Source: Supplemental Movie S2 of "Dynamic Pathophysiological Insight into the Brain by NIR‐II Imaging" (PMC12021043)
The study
The authors make a fluorescent probe, 4T-BSA (a small organic dye bound to bovine serum albumin), inject it into the blood of anaesthetised C57BL/6 mice, and image brain vessels, blood flow and blood-brain barrier leakage in models of neurological disease.

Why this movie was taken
It is part of the measurement of regional cerebral perfusion. The mouse is a middle cerebral artery occlusion (MCAO) model: a silicone-tipped thread was passed through the left common carotid artery to block the left middle cerebral artery. The head is viewed without craniotomy, hair removed. 4T-BSA (35 nM) is given by tail vein, with image acquisition synchronized to the injection. Single greyscale panel; brighter means more probe fluorescence (808 nm excitation, 1350 nm long-pass filter). The text gives 1 frame per second and 1000 ms exposure for these series; no clock, scale bar or labels are seen in the two frames checked, and which image side is the animal's left is not marked.

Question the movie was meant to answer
Where and when does probe signal appear across the head after injection, and how does it compare between the two sides over time?

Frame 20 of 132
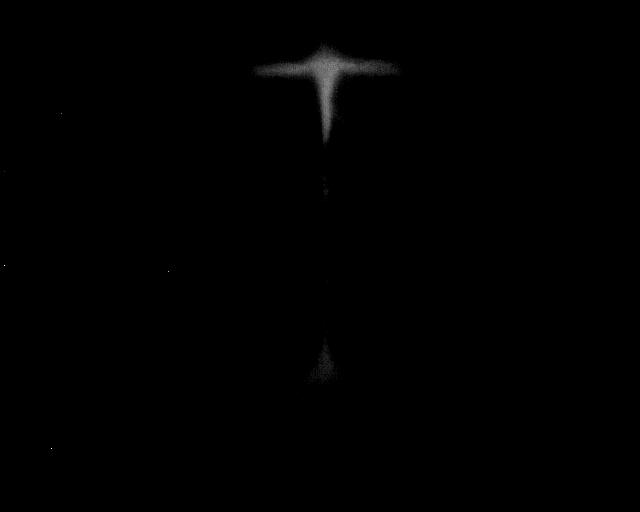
The mouse brain is fed from below by the carotid and vertebral arteries. Each middle cerebral artery supplies much of the lateral cortex and striatum, and cortical veins drain much of the dorsal surface into sinuses under the skull. Here a thread blocks the left middle cerebral artery, so its territory depends on collaterals, such as pial connections from the anterior cerebral artery. Albumin-bound 4T stays largely in plasma where the blood-brain barrier is intact, so its arrival and build-up on each side can report perfusion.

The head is dark at first, so the signal is fresh probe, not detectable residue from an earlier dose. It appears within about 3 s at the caudal confluence of sinuses, spreads into both transverse sinuses by about 6 s, and reaches a fainter midline wedge at the opposite end at about 18 s. That wedge is probably the rostral confluence near the olfactory bulbs, which would put the nose at that end. The caudal confluence collects both the superior sagittal sinus and the straight sinus, which drains the deep brain (PMC4466257), so its large blood volume, and perhaps early deep return, can make it visible first. Probe must pass arteries before veins, but no arterial phase shows, probably because those vessels are thinner, deeper or below the display threshold. The transverse sinuses look similar, but they drain both hemispheres, and both cortices are still dark, so the blocked territory cannot yet be judged.

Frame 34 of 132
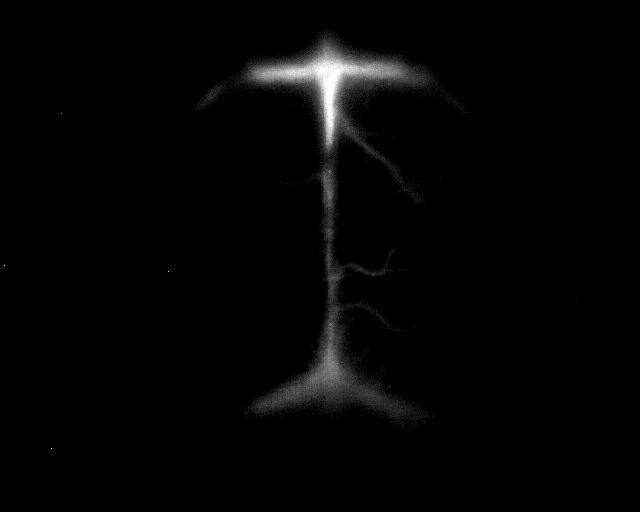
Fresh probe is now accumulating in the brain's venous outflow: the sinuses brighten steadily over about 14 s as labelled blood returns through veins. The superior sagittal sinus fills in as a continuous channel, and paired veins become visible at the rostral confluence, where the rostral rhinal veins around the olfactory bulbs normally join it (PMC4466257).

The two hemispheres now differ. On one side, three cortical veins joining the sagittal sinus become visible, first the caudal one at about 23 s and then two farther rostrally within a few seconds; the other side shows only a very faint trace, about 10 s later. The caudal vein appears to lengthen away from the sinus, but probably its wider end simply crosses the display threshold first, while blood runs toward the sinus.

The side without clear veins is probably the occluded one, where less labelled blood crosses the capillaries; carotid occlusion could also lower flow beyond the middle cerebral territory. Natural asymmetry of bridging veins could look similar. Both transverse sinuses still brighten, as expected for shared drainage.

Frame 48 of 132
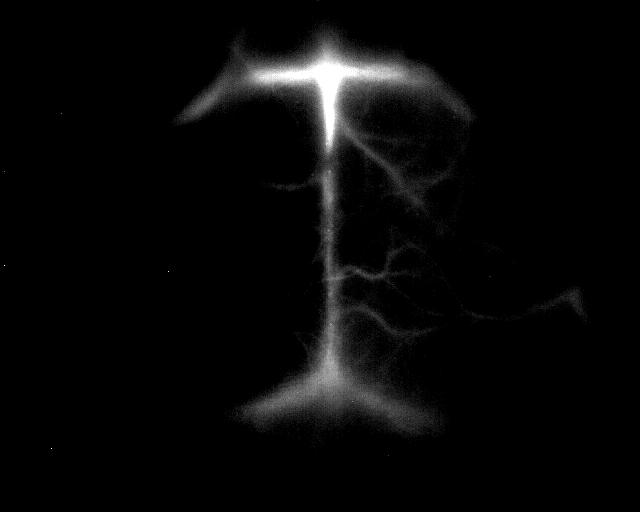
Labelled plasma is now reaching finer vessels across the better-filled hemisphere. The caudal cortical vein gains tributaries and an arc running toward the lateral transverse sinus, the rostral veins gain branches, and much of this network brightens together. A separate lateral vessel is visible first at its outer end, then along a thin course toward the midline. That order could fit inflow from a middle cerebral artery branch, but a lateral vein or a vessel outside the skull could look the same.

The opposite hemisphere lags: one short vein joining the sagittal sinus firms up, with a few twigs rostrally, so some blood does cross that side, perhaps through collaterals. Its lateral transverse sinus fills strongly, as expected if shared drainage is open while local supply is poor.

The rise continues for another 14 s without clear washout. Mouse blood recirculates within seconds, so the signal probably reflects continuing injection or mixing as well as arrival, and increasingly blood volume.

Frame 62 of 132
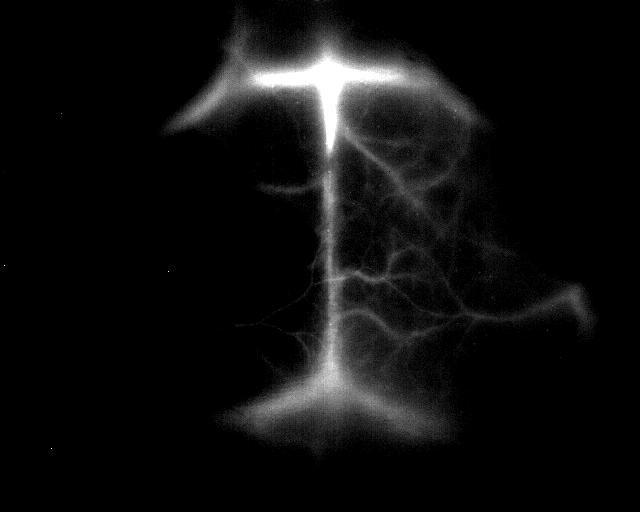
The better-filled hemisphere now shows a connected surface network. The lateral vessel, which looked separate, brightens and thickens along its course, and its medial branches appear to meet both rostral veins. That continuity makes a cortical vein linking midline and lateral drainage more likely than the arterial branch I suggested, though overlapping vessels in projection could mimic it. Fine twigs and a faint haze between the larger vessels probably reflect plasma filling unresolved small vessels, plus scattered light; they are not evidence of barrier leakage.

Across the midline, some labelled plasma is arriving late and mostly near the sinus. The short vein strengthens, rostral twigs sharpen, and over the last few seconds a thin vessel emerges running laterally. It could be a small vein or an anterior cerebral collateral. The lateral cortex beyond stays dark, fitting reduced middle cerebral supply with partial medial sparing. The rise remains gradual, without visible washout, and the saturated caudal confluence can no longer report further increases.

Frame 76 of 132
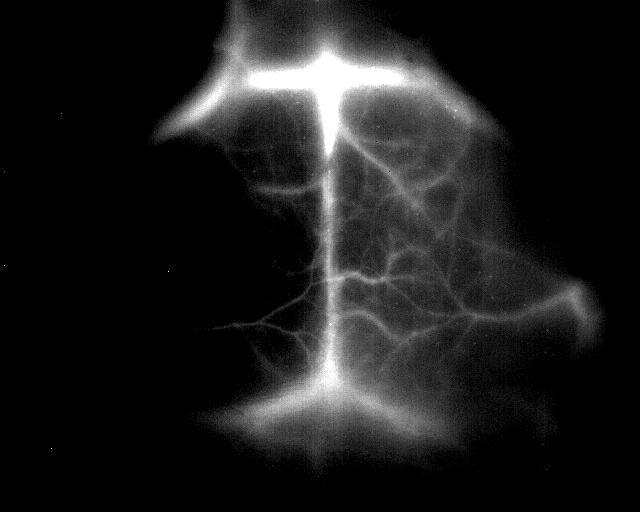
The circulating dose now appears to climb steeply. Signal over the whole head nearly doubles in these 14 s, mostly after about 70 s, and the surge reaches both hemispheres, the neck and the nose together. A shared cause, probably more probe entering the blood, explains this better than a local change in cerebral flow.

On the poorly filled side, the surge makes the caudomedial cortex clearly visible: fine vessels and a haze emerge between the transverse sinus and the short vein, where only a trace showed before. The haze includes scatter from the saturated sinuses, but resolved vessels within it argue for real filling. The posterior cerebral artery, fed in part by the vertebrobasilar system, probably helps supply this zone. Much of its late appearance is probably a poorly supplied bed crossing the display threshold as the dose rises, so its timing does not date the arrival of blood.

More rostrally, the thin lateral vessel strengthens, and its two limbs reach the sagittal sinus at separate levels. This resembles the converging veins opposite, so a draining vein now seems likelier than the anterior cerebral collateral I considered.

The lateral cortex between these zones stays dark even through the surge, fitting a middle cerebral deficit bordered by better-supplied territories. Dark means below the display threshold, not zero flow.

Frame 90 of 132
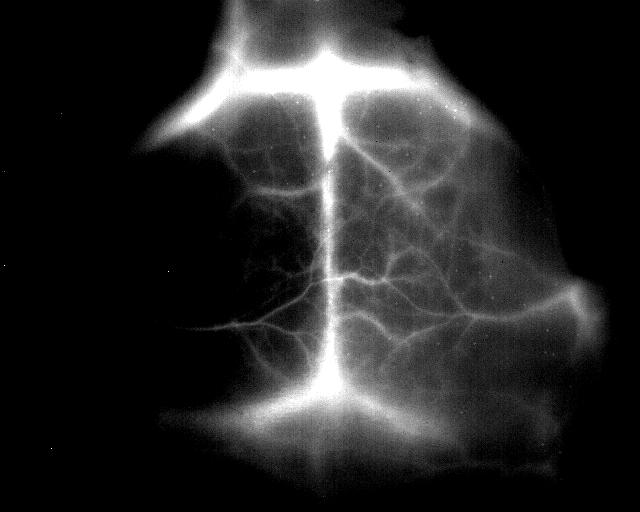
The shared surge ends in this interval: signal still climbs steeply to about 80 s, slows, and is level by about 86 s in the better-filled hemisphere. Circulating probe has probably reached a plateau. A small ripple about every 3-4 s moves with the head outline and persists on the plateau, so it is probably breathing and not stepwise filling.

In the poorly filled hemisphere, labelled plasma becomes detectable in a parasagittal strip, closing the gap between the caudal and rostral vessels. Fine twigs and haze emerge beside the sagittal sinus, where anterior cerebral branches normally supply medial cortex. The strip rises and levels off with the opposite side, so the shared increase in dose explains its appearance better than sudden opening of collaterals. The short vein joins a faint arc toward the transverse sinus, resembling the arc opposite and suggesting similar venous anatomy with different filling.

The thin rostral vein behaves differently. It roughly doubles in contrast between about 83 and 90 s and becomes traceable farther laterally while its counterpart opposite gains under a tenth. That points to delayed local filling, not only a threshold effect.

Lateral cortex remains dark despite the earlier general gain, strengthening the case for a persistent middle cerebral deficit, though carotid blockage may contribute.

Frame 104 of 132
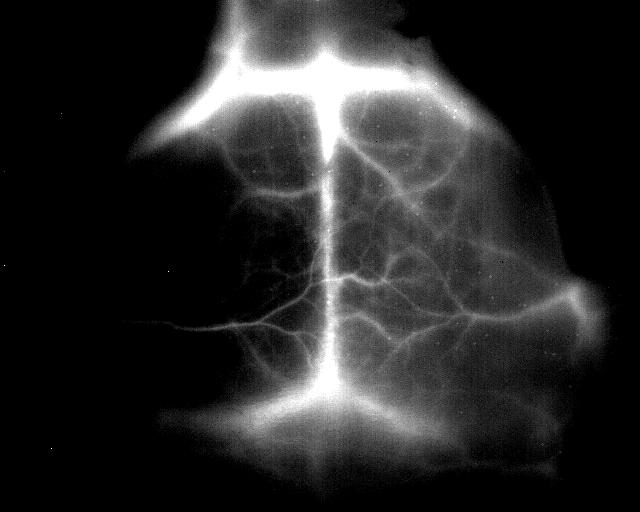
Circulating probe stays at its plateau. In the better-filled hemisphere the large lateral vein is steady and the medial haze eases by a few per cent, too little to call washout. In the poorly filled hemisphere the caudomedial and parasagittal haze is also level, so neither cortex is gaining appreciable labelled blood.

The thin rostral vein is the clear exception within the dark hemisphere. It nearly doubles in contrast along its visible course and becomes traceable farther into the dark lateral zone, its outer tip appearing late and faintly. With the rest of the cortex steady and the midline nearly still, a general rise in dose or a head turn cannot readily explain this. Labelled blood is probably filling the vessel slowly from its medial end. Its two medial limbs join a trunk like the one opposite, so it may be a vein carrying blood laterally from medial cortex. It could instead be a middle cerebral branch fed backwards through pial collaterals; in network models built from C57BL/6 mice, occlusion makes collateral flow run from the anterior to the middle cerebral side (PMC10621965). Tissue depth could also dim its outer part.

The trunk remains thinner and fainter than its counterpart, and the cortex around it stays dark, so its filling does not show that local capillaries are perfused. The lateral transverse sinus on this side also brightens, while the lateral cortical deficit persists.

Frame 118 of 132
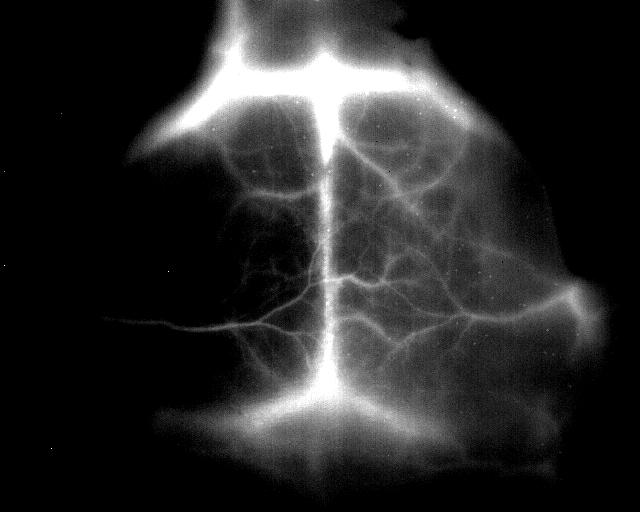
The circulating probe stays near its plateau: veins and haze in the better-filled hemisphere hold almost steady, without clear washout, while the poorly filled side gains only at its margins. The thin rostral vein becomes traceable somewhat farther laterally, mostly in the first few seconds, and its already visible part brightens by about a third. Faint haze and twigs also strengthen slightly beside the sagittal sinus and near the rostral confluence. Faint vessels crossing the display threshold could make the newest twigs appear, but not brighten a segment already in view, so slow collateral delivery or slow venous filling is more likely for the vein.

With the supply of probe nearly steady, signal increasingly reflects the volume of labelled plasma, not arrival time. Lateral cortex that remains dark has therefore probably received little labelled blood, or holds little blood in its small vessels, rather than merely lagging by seconds.

The deficit also reaches the outer head, where the other side shows diffuse signal to its edge. In mice, the carotid ligations used for this surgery lowered oxygenation of the temporal muscle on the operated side, even in most sham animals (PMC5347084), so not all this darkness need map middle cerebral ischaemia; head tilt could add to it.

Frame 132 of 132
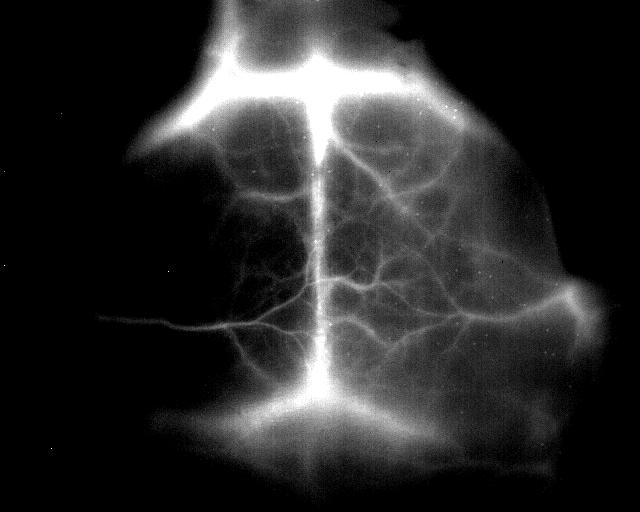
The cerebral circulation ends the movie close to steady state: the better-filled hemisphere's veins and most of its haze hold with no clear washout, so labelled plasma is probably well mixed. The head now turns slightly: the sagittal sinus drifts toward the poorly filled side while structures near both lateral edges move less than half as far. That pattern fits a small roll, which would turn the dark lateral cortex somewhat away from the camera.

On the poorly filled side, parasagittal twigs and haze strengthen, and a roll or focus change could explain these as well as new filling does. The thin rostral vein is less easily dismissed, because much of its gain came before the main movement. It still brightens, mainly toward its outer end, but hardly extends farther, as if its slow filling is nearing completion.

The lateral territory stays dark to the end, while medial and caudal cortex has partly filled. This lasting contrast fits middle cerebral ischaemia with partial supply from neighbouring territories, though it measures neither flow nor infarction.

One caution on my earlier side assignment: if this dorsal view is not mirrored, the dark side is the animal's right, so matching it to the left occlusion requires a mirrored image.

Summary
The carotid and vertebral arteries feed the mouse brain, and cortical veins drain much of its surface into dural sinuses. Here one middle cerebral artery is blocked, so its territory depends on collaterals. Albumin-bound probe should stay mostly in plasma, so it reports arrival first and blood volume later.

At 1 frame per second, an initially dark head shows probe at the caudal confluence by about 3 s and in the midline and transverse sinuses by 20 s, with both cortices dark. From about 23 s cortical veins appear on one side; by 48–62 s that hemisphere shows a connected network with haze, probably from unresolved small vessels. The opposite side lags: a short vein is faint by about 33 s and firm by 48 s, and a thin rostral vein emerges by about 60 s. Between about 70 and 86 s signal surges over the whole head, probably from rising circulating dose, and the poorly filled side's caudomedial cortex and then a parasagittal strip become clearly visible. From about 86 s the better-filled side is at a plateau without clear washout. On the other side the thin rostral vein keeps filling, with small medial gains after about 104 s. Lateral cortex stays dark to 132 s, fitting a middle cerebral deficit with partial supply from neighbouring anterior and posterior cerebral territories.

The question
The movie answers this partly. Signal is seen first in the shared sinuses (frames 3–20), then in one hemisphere's cortical veins (frames 23–34) and finer network (frames 48–62). The other hemisphere fills later and mainly medially and caudally (frames 62–90), and its lateral zone remains dark (frame 132). The difference between sides and its persistence are clear. In the paper's venous-thrombosis movie of another mouse, matched lateral regions on the two sides are almost equally bright, so this kind of view does not necessarily darken one side.

True arrival times are not clear: no arterial phase was resolved, faint vessels appear only above the display threshold, the dose itself seems to surge midway, the sinuses saturate, and the head rolls slightly late. Neither flow nor infarction is measured. The darker side is presumably the occluded left, but an unmirrored dorsal view would make it the right.

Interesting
1. One thin vessel on the poorly filled side fills slowly from its medial end into dark cortex. Between frames 90 and 118 its contrast more than doubles while the better-filled side is flat, so neither a rising dose nor the display threshold alone explains it. It may be a vein carrying medially collected blood laterally, or a middle cerebral branch fed backwards by anterior cerebral collaterals, as modelled for C57BL/6 mice (PMC10621965). Movement of the filled end need not give flow direction; speckle imaging for flow and two-photon line scans for direction could settle it.

2. The lateral transverse sinus on the poorly filled side looks brighter than its counterpart from frame 34, about twofold at its brightest part by frame 48, and a bright vessel already continues from it toward the neck by frames 44–48. Outflow may favour that side despite poor cortical supply. The asymmetry is visible, but minor natural asymmetry of mouse transverse sinuses (PMC4466257) or head tilt could explain it. Imaging the same mice before and after occlusion, with the head levelled, would test this.

3. Darkness reaches the outer head, where the other side shows diffuse signal. Carotid surgery may reduce flow to scalp and muscle, exaggerating the apparent brain deficit; temporal muscle oxygenation fell even in most sham mice with these ligations (PMC5347084). Sham mice with carotid ligation alone, imaged before and after scalp removal, would separate these effects.

